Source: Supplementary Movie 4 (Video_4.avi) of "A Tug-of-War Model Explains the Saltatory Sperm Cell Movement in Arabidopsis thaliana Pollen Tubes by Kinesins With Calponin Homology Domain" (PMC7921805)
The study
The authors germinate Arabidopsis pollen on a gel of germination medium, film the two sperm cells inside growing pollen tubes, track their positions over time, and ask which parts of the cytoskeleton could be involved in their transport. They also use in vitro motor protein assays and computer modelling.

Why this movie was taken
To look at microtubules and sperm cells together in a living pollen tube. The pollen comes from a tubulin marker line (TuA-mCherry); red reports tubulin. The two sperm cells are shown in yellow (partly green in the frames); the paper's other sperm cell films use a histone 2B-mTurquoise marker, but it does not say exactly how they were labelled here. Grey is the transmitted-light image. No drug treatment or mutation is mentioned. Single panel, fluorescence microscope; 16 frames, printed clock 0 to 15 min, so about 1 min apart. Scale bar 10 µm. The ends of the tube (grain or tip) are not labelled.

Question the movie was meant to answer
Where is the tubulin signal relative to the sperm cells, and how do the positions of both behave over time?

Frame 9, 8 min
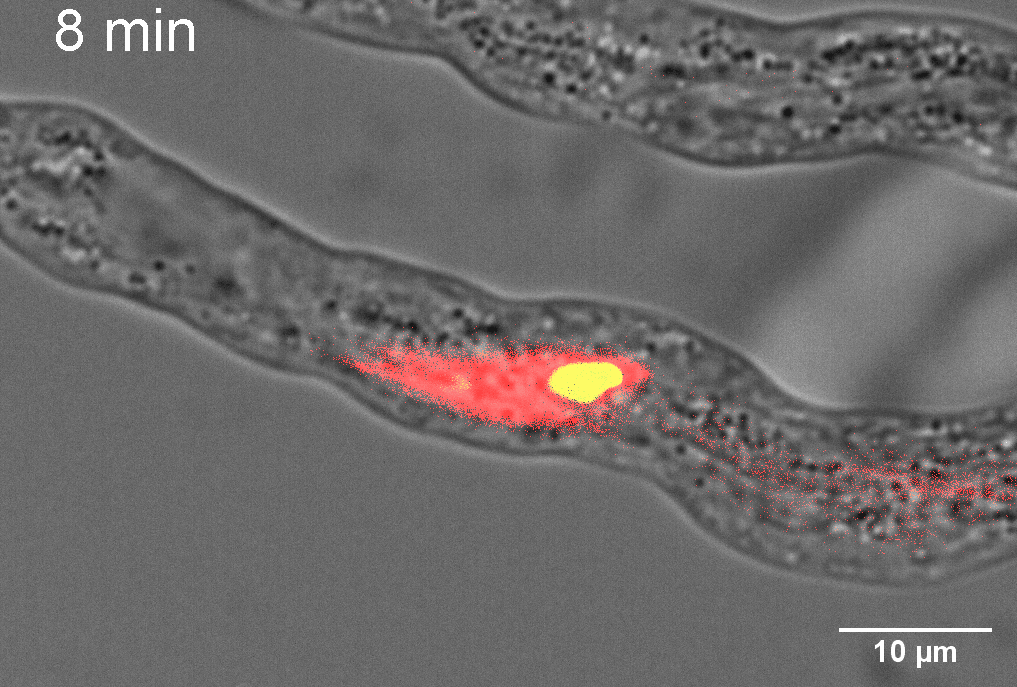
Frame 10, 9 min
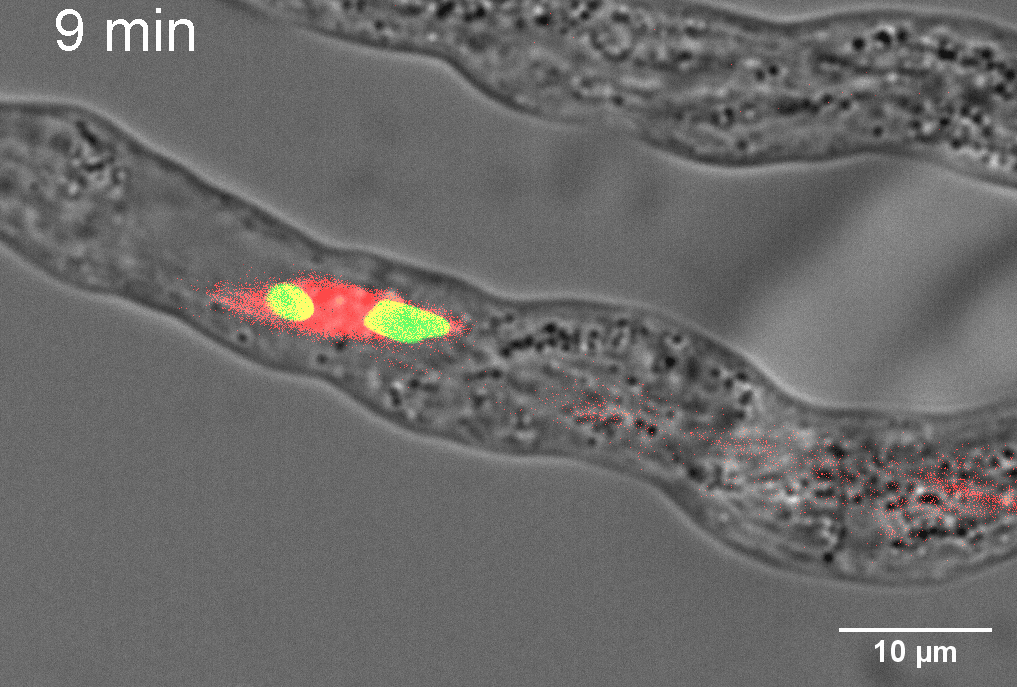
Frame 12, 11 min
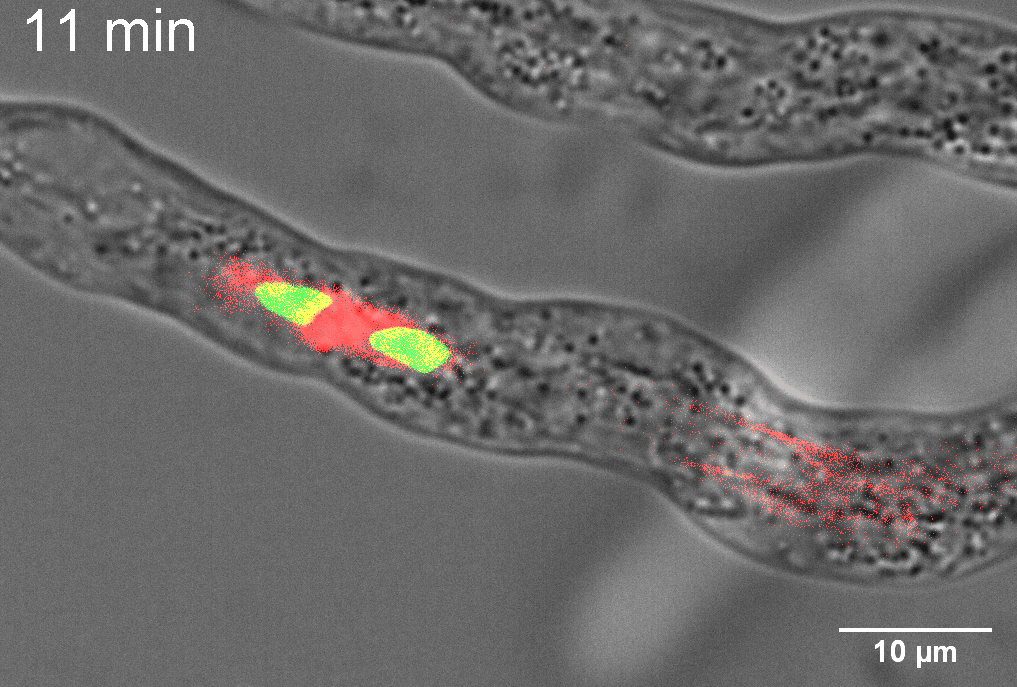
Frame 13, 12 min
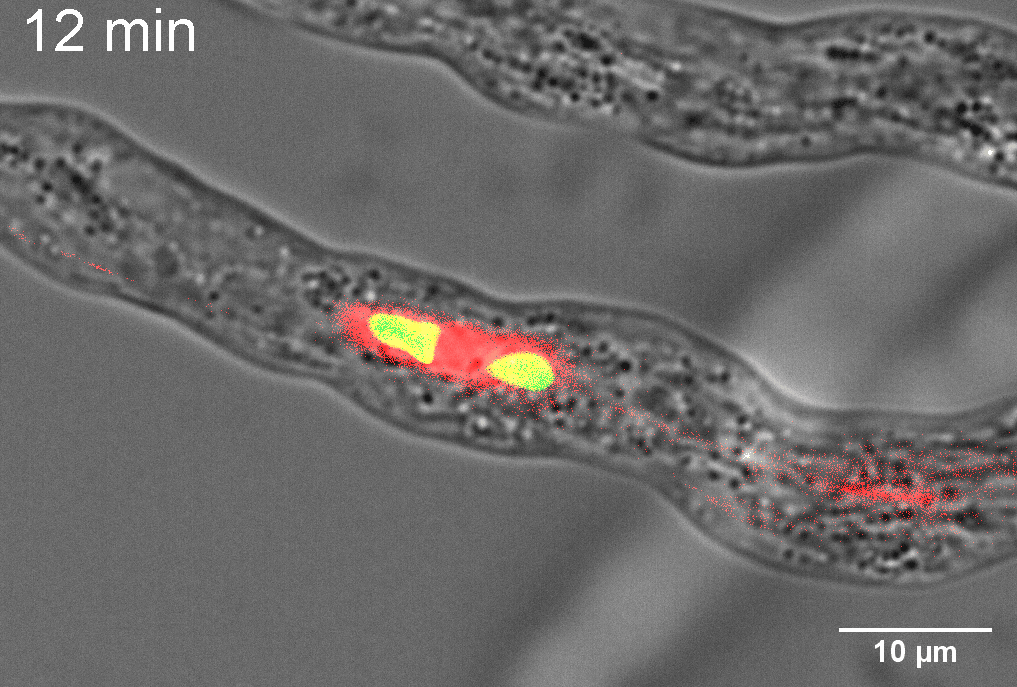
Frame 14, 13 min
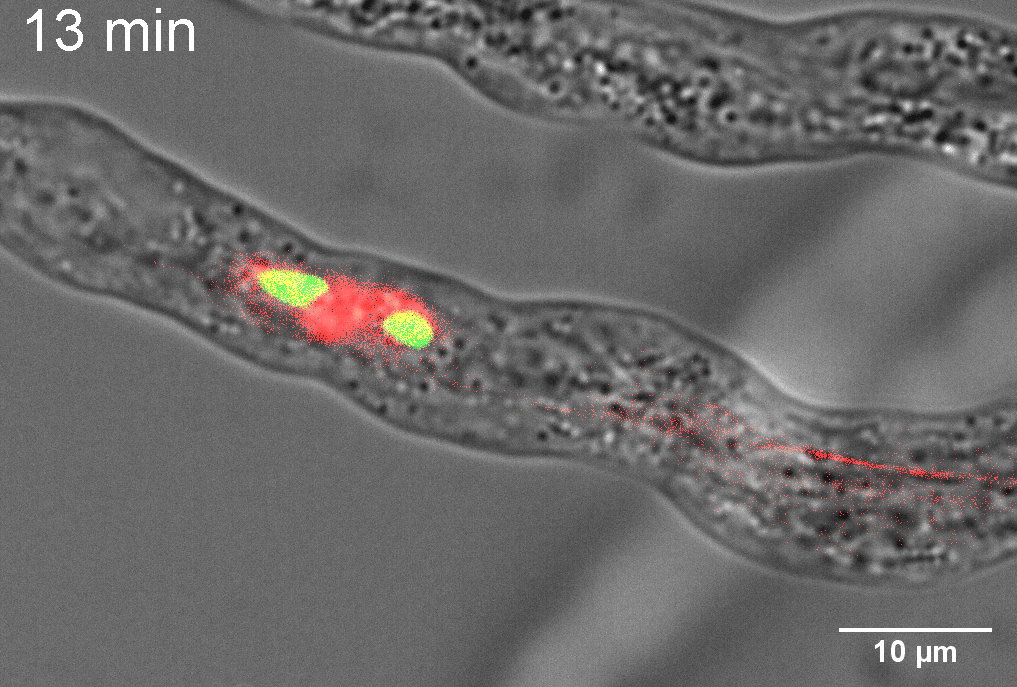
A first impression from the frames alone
The pair keeps returning to nearly the same station before finally passing it. Seen: at 9, 11, 13 and 14 min the leading sperm lies within roughly 1 µm of the same place along the tube, and so does the rear sperm. In between it makes backward excursions of about 3 µm (10 min) and 7–8 µm (12 min). At 5 min, just before the large reversal, it had stopped only 1–2 µm from there. The last run at 15 min carries it about 7–8 µm beyond. The notes record that each backtrack is regained, but not that the forward stops coincide. Backward stops vary while forward stops do not, which an unbiased random walk does not readily predict. Inference: a local barrier (tube narrowing, packed organelles, vegetative nucleus or vacuole ahead), a turning point of streaming lanes, or a fixed-length tether could set a forward limit that is later released.

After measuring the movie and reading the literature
Sperm pair revisits one spot before moving on
In one pollen tube the two sperm cells are seen at almost the same place at 9, 11, 13 and 14 minutes, slipping back in between and then moving on, but with one picture a minute, in one tube, this could be chance timing and does not show a barrier.

The test that would settle this, tracking every few seconds in many tubes with actin, vacuole and nuclear markers, cannot be run on this film. What follows concerns one sperm pair in one tube.

Sperm cells in a pollen tube do not swim; they are carried, lurching towards the tip and back. The first reader noticed that the pair seems to reach the same forward position repeatedly before getting past it.

The positions are real. The leading nucleus lies at 50.0, 50.0, 50.3 and 49.4 µm at 9, 11, 13 and 14 min; the rear spans 1.4 to 1.5 µm. This holds at four segmentation thresholds. Between arrivals the pair falls back 3 to 5 and then about 8 µm; at 15 min it is 9 to 10 µm further on. Walls stay put and no frame is repeated. Since 13 and 14 min are neighbouring frames, there are three arrivals and two returns.

Is it more than chance? Shuffled steps match the observed tightness in 0.2 to 0.7% of trials, but in 3 to 4.5% with a 1.5 µm tolerance in either direction and 5 to 7% at 2 µm. Crowding of all positions is not unusual (p above 0.3). The pattern was also picked by eye. Sampling is the larger problem: the pair can move 20 µm in a minute, so a stop is not shown. Thinning the 10 s films to 60 s misses the true extreme by 1.5 to 2.9 µm in the worst tenth of cases.

Of two other independent tubes, Video 1 has no comparable triplet in 248 overlapping windows. In Video 3 the leading sperm arrives three times at about 156 to 161 µm from the grain, at a visible neck or tube end, with a dwell of almost 6 min: probably a trivial boundary.

Causes are untested. The tube is narrowest near the station, but the tubulin cage fills only half of it. A clear zone ahead is not consistent across stops. Streaming or a tether remains possible.

The paper describes saltatory motion, including a pair moving between two lines in another tube, but not repeated forward stops. Its Figure 4 shows the 0 to 12 min panels in the reverse of the movie's order; a growing neighbouring tube supports the movie. Wang and colleagues (PMC11211427) report repeated trials at branch sites in drug-treated tubes.

Verdict: observation confirmed in 1 of 1 tube, barrier not shown; a modest instance of known back-and-forth transport.

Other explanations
All are inferences; none was tested directly.

1. Narrow part of the tube (about 10%). For: lumen 8.0 to 8.4 µm wide at 47 to 57 µm against 9.3 to 10.1 µm just behind; narrowest point (47.8 µm) about 2 µm from the lead stop. Against: the tubulin cage is only 4 to 5 µm wide there, the lead nucleus already reached 48.0 µm at 5 min, and the pair finally passed with no visible change of wall.

2. Vacuole, packed organelles or unlabelled vegetative nucleus ahead (about 10%). For: a smooth zone lies ahead at 9 min (texture 5 to 6 at 52 to 60 µm). Against: at 11, 13 and 14 min the same zone reads about 8 to 15, so it is not consistent with the stops. Vegetative nucleus not visible.

3. Turning point of actomyosin streaming (about 10%). For: PMC11211427 links vegetative nucleus movement to surrounding streaming. Not measurable at 1 frame per minute.

4. Fixed-length tether to vegetative nucleus or tip (about 5%). PMC7529407 reports a fixed nucleus to tip distance. Nucleus and tip are out of view; it would need anchors fixed for 5 min, then a 9 to 10 µm jump.

5. Drift, repeated frames or reversed time: rejected. Walls fixed, no identical frames, and an out-of-focus neighbouring tube advances in every frame from 5 to 12 min in movie order.

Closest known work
Nearest: PMC7921805 (source, opened). Same: forward, backward and pause motion; Figure 1A shows movement between two limits. Differs: no test of repeated forward stops, no barrier proposed.

PMC11211427 (opened by passages). Same: germ units 'hesitated' at a branch site, the nuclei made several trials and oscillated repeatedly; nuclear movement correlates with streaming. Differs: drug-treated branched tubes and the vegetative nucleus, not an untreated mid-tube sperm pair.

PMC7529407 (opened by passages): nucleus and germ unit keep a fixed distance from the tip. Differs: no repeated stop.

PMC8062503 (opened by passages): callose plugs seal immotile nuclei behind them. Differs: permanent seal in mutant tubes.

Left as new: only the coincidence of three forward arrivals, in one untreated tube.

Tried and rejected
Drift, repeated frames and reversed time as causes. Physical block by the tube wall (cage 4 to 5 µm in an 8 µm tube). A clear zone ahead as a constant barrier (clearest at 9 min, not consistent at later stops). Cage front as the station: 53.2, 49.4, 53.5 and 54.1 µm at 9, 11, 13 and 14 min, less consistent than the nuclei, perhaps from thresholding; this counts against a limit at the cage front. Dependence on the colour threshold or on the imputed 8 min point: none of importance. First trackings of Videos 1 and 3 were contaminated by text or a static grain and redone. The Video 3 rear plateau at 112 µm after 47 min is a lost-track artefact and was not used.

